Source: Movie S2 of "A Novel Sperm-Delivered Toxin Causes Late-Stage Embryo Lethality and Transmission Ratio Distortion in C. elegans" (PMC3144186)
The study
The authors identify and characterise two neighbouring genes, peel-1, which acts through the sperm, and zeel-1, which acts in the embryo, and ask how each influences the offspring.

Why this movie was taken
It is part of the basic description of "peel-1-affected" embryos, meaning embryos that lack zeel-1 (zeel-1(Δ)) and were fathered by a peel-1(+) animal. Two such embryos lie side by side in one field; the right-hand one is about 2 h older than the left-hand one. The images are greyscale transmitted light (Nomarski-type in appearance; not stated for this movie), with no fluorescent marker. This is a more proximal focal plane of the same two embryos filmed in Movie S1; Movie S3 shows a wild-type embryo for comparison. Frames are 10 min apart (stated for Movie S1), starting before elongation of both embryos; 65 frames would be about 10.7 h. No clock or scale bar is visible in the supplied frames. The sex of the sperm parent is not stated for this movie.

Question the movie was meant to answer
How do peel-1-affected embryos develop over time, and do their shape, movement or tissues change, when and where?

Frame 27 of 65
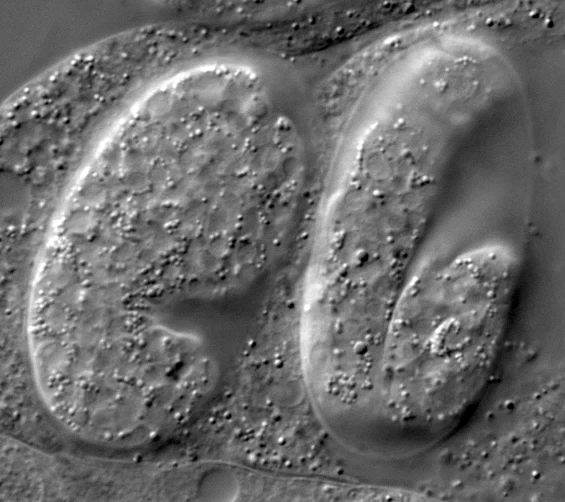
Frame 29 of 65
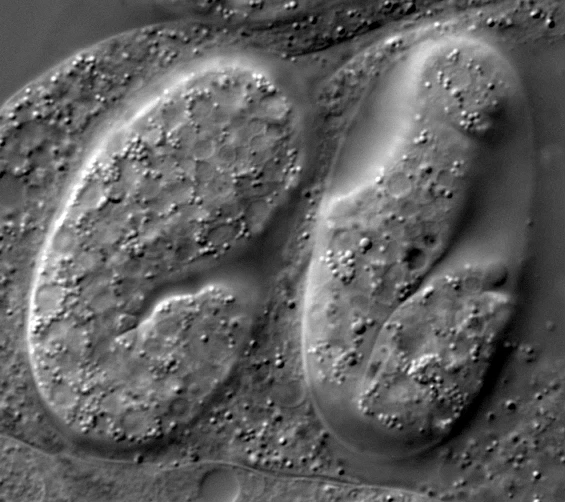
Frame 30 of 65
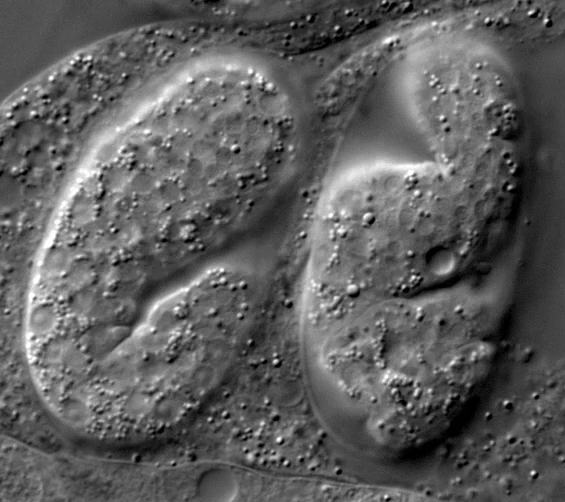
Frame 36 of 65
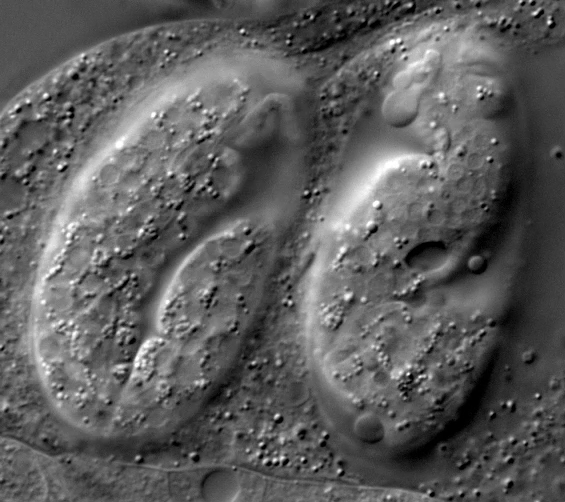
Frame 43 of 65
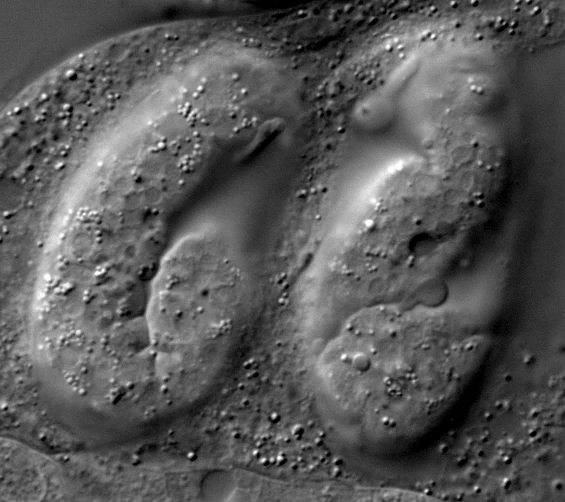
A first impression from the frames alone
Vacuoles open in the same body region of both embryos at nearly the same developmental age, not at the same clock time. Seen: dark round profiles gather along the ventral trunk of the older embryo in frame 29, and a smooth vacuole with relief opposite to the yolk granules is present in frame 30. The younger embryo repeats this in frames 43 and 44, 14 frames (about 2 h 20 min) later, close to the offset between their body bends. The embryos share one preparation, so a common insult from light, oxygen or mounting should have struck both at once. Inference: an embryo-intrinsic clock sets the breakdown, for example a particular ventral cell becoming competent to swell, or losing the last protection, at a fixed stage. Two vacuoles in the younger embryo argue that more than one cell can be affected. With only two embryos, the match could be chance.

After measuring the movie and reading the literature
Poisoned embryos' excretory cells balloon at matching ages
In two of two poisoned worm embryos filmed together, fluid-filled vacuoles open in the same part of the body at a similar developmental age rather than the same clock time, an event the original paper already describes as swelling of the excretory cell about two hours after development stalls.

What cannot be tested comes first. The movie has two embryos, no cell marker, and no condition separating stage from body collapse. Developmental age was matched by eye; an automated match failed.

Within those limits the observation is real in 2 of 2 embryos. The older has no vacuole to frame 28, dark pits in 29 and a round vacuole in 30. The younger has pits in 42-43 and two vacuoles in 44. Fitted radii grow from 12 to 17 px and from 9 to 16 px, with relief opposite to the yolk. The detector separates weakly and failed in some frames, so onset rests on eye plus growth. Sharpness does not jump at onset.

The onset offset is 14 frames, 140 min. Body bends suggest about 16 frames and the caption about 12, so the embryos agree in stage to about 20 min. One insult acting on both at the same moment does not fit. One wild-type embryo shows no such vacuole in 32 of 63 frames and hatches, but it is a separate recording. Movie S1 is the same pair, not a repeat.

The source paper already reports this event. It states that about 2 h after the embryos arrest and compress, the epidermis leaks and the excretory-cell lumen distends into large vacuoles, citing this movie and Fig 4D. It plots leakage, not vacuoles, against the 1.5-fold stage, mostly 2-3.5 h in male-sired embryos. Heat-shock toxin as late as 30 min before 2-fold reproduces the defects, and the authors consider direct action at that stage. The reader's 'embryo-intrinsic clock' therefore fits but is neither new nor proved here. Two vacuoles do not show two cells: canal cysts can form in series along one cell. Later work found that PEEL-1 with PMPL-1 forms a cation channel and swells cells, and proposed that PMPL-1 may control the timing.

What is left is small. In both embryos the vacuole appears within about 10-20 min of the body pulling from the eggshell. Whether collapse drives swelling, or both share a cause, is open; the authors could not score distension in muscle-only rescue. This is a lead from two embryos, not a finding.

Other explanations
1. Collapse or muscle detachment triggers the swelling mechanically or osmotically. For: within about 1-2 frames of shell retraction in 2 of 2 embryos. Against: the authors say the four defects are not known as side effects of one another. They could not assay excretory distension in muscle-only rescue. Untested; about 35% as a contributing trigger, compatible with the best explanation.
2. One insult at one clock time (light, oxygen, mounting). Against: 140 min apart in one field. The wild type hatches, but it is a separate recording, so exposure may differ. A stage-sensitive insult is not excluded by timing alone; about 3%.
3. Vacuoles in other ventral cells. For: two profiles in the younger; heat-shocked adults form vacuoles in many tissues. Against: authors' identification. About 10%.
4. Focus drift revealing existing cavities. For: slow sharpness loss in the older embryo and rearrangement at 29-30. Against: no sharpness jump, radii grow. About 3%.
5. Chance agreement in two embryos: cannot be excluded from this movie; the paper's staged leakage data (Fig 5D) make it less likely.

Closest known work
PMC3144186 (source; opened, passages and figures) is the nearest: same vacuoles, cell named, timing given relative to arrest. Left as new: only the per-embryo onset numbers and coincidence with collapse in two embryos.
PMC12136403 (opened, passages): PEEL-1 with PMPL-1 makes a cation channel and swells cells; pmpl-1 promoter is active in embryos before toxicity; authors propose PMPL-1 may control timing. Differs: no staging of excretory vacuoles in passages read.
PMC7557474 (opened, passages): excretory canal cysts can appear nearly instantly in embryos, attributed to fluid pressure against a failing luminal cytoskeleton. Differs: exc-type mutants, not PEEL-1.
PMC8551626 (not opened; search abstract): sup-35/pha-1 toxin and epithelia; different element.

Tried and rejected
Automated stage matching of the two embryos: correlations no more than 0.30 and visibly wrong matches before the bend, so unused. Ring-template tracking of full vacuole histories: usable only around onset, so late shrinkage is not quantified. Same detector on Movie S1: no clear onset. Exact 12-frame offset from the caption: by-eye bend matching gives about 16. Tests that cannot be run here: cell marker, many embryos of mixed age, separation of collapse from swelling.

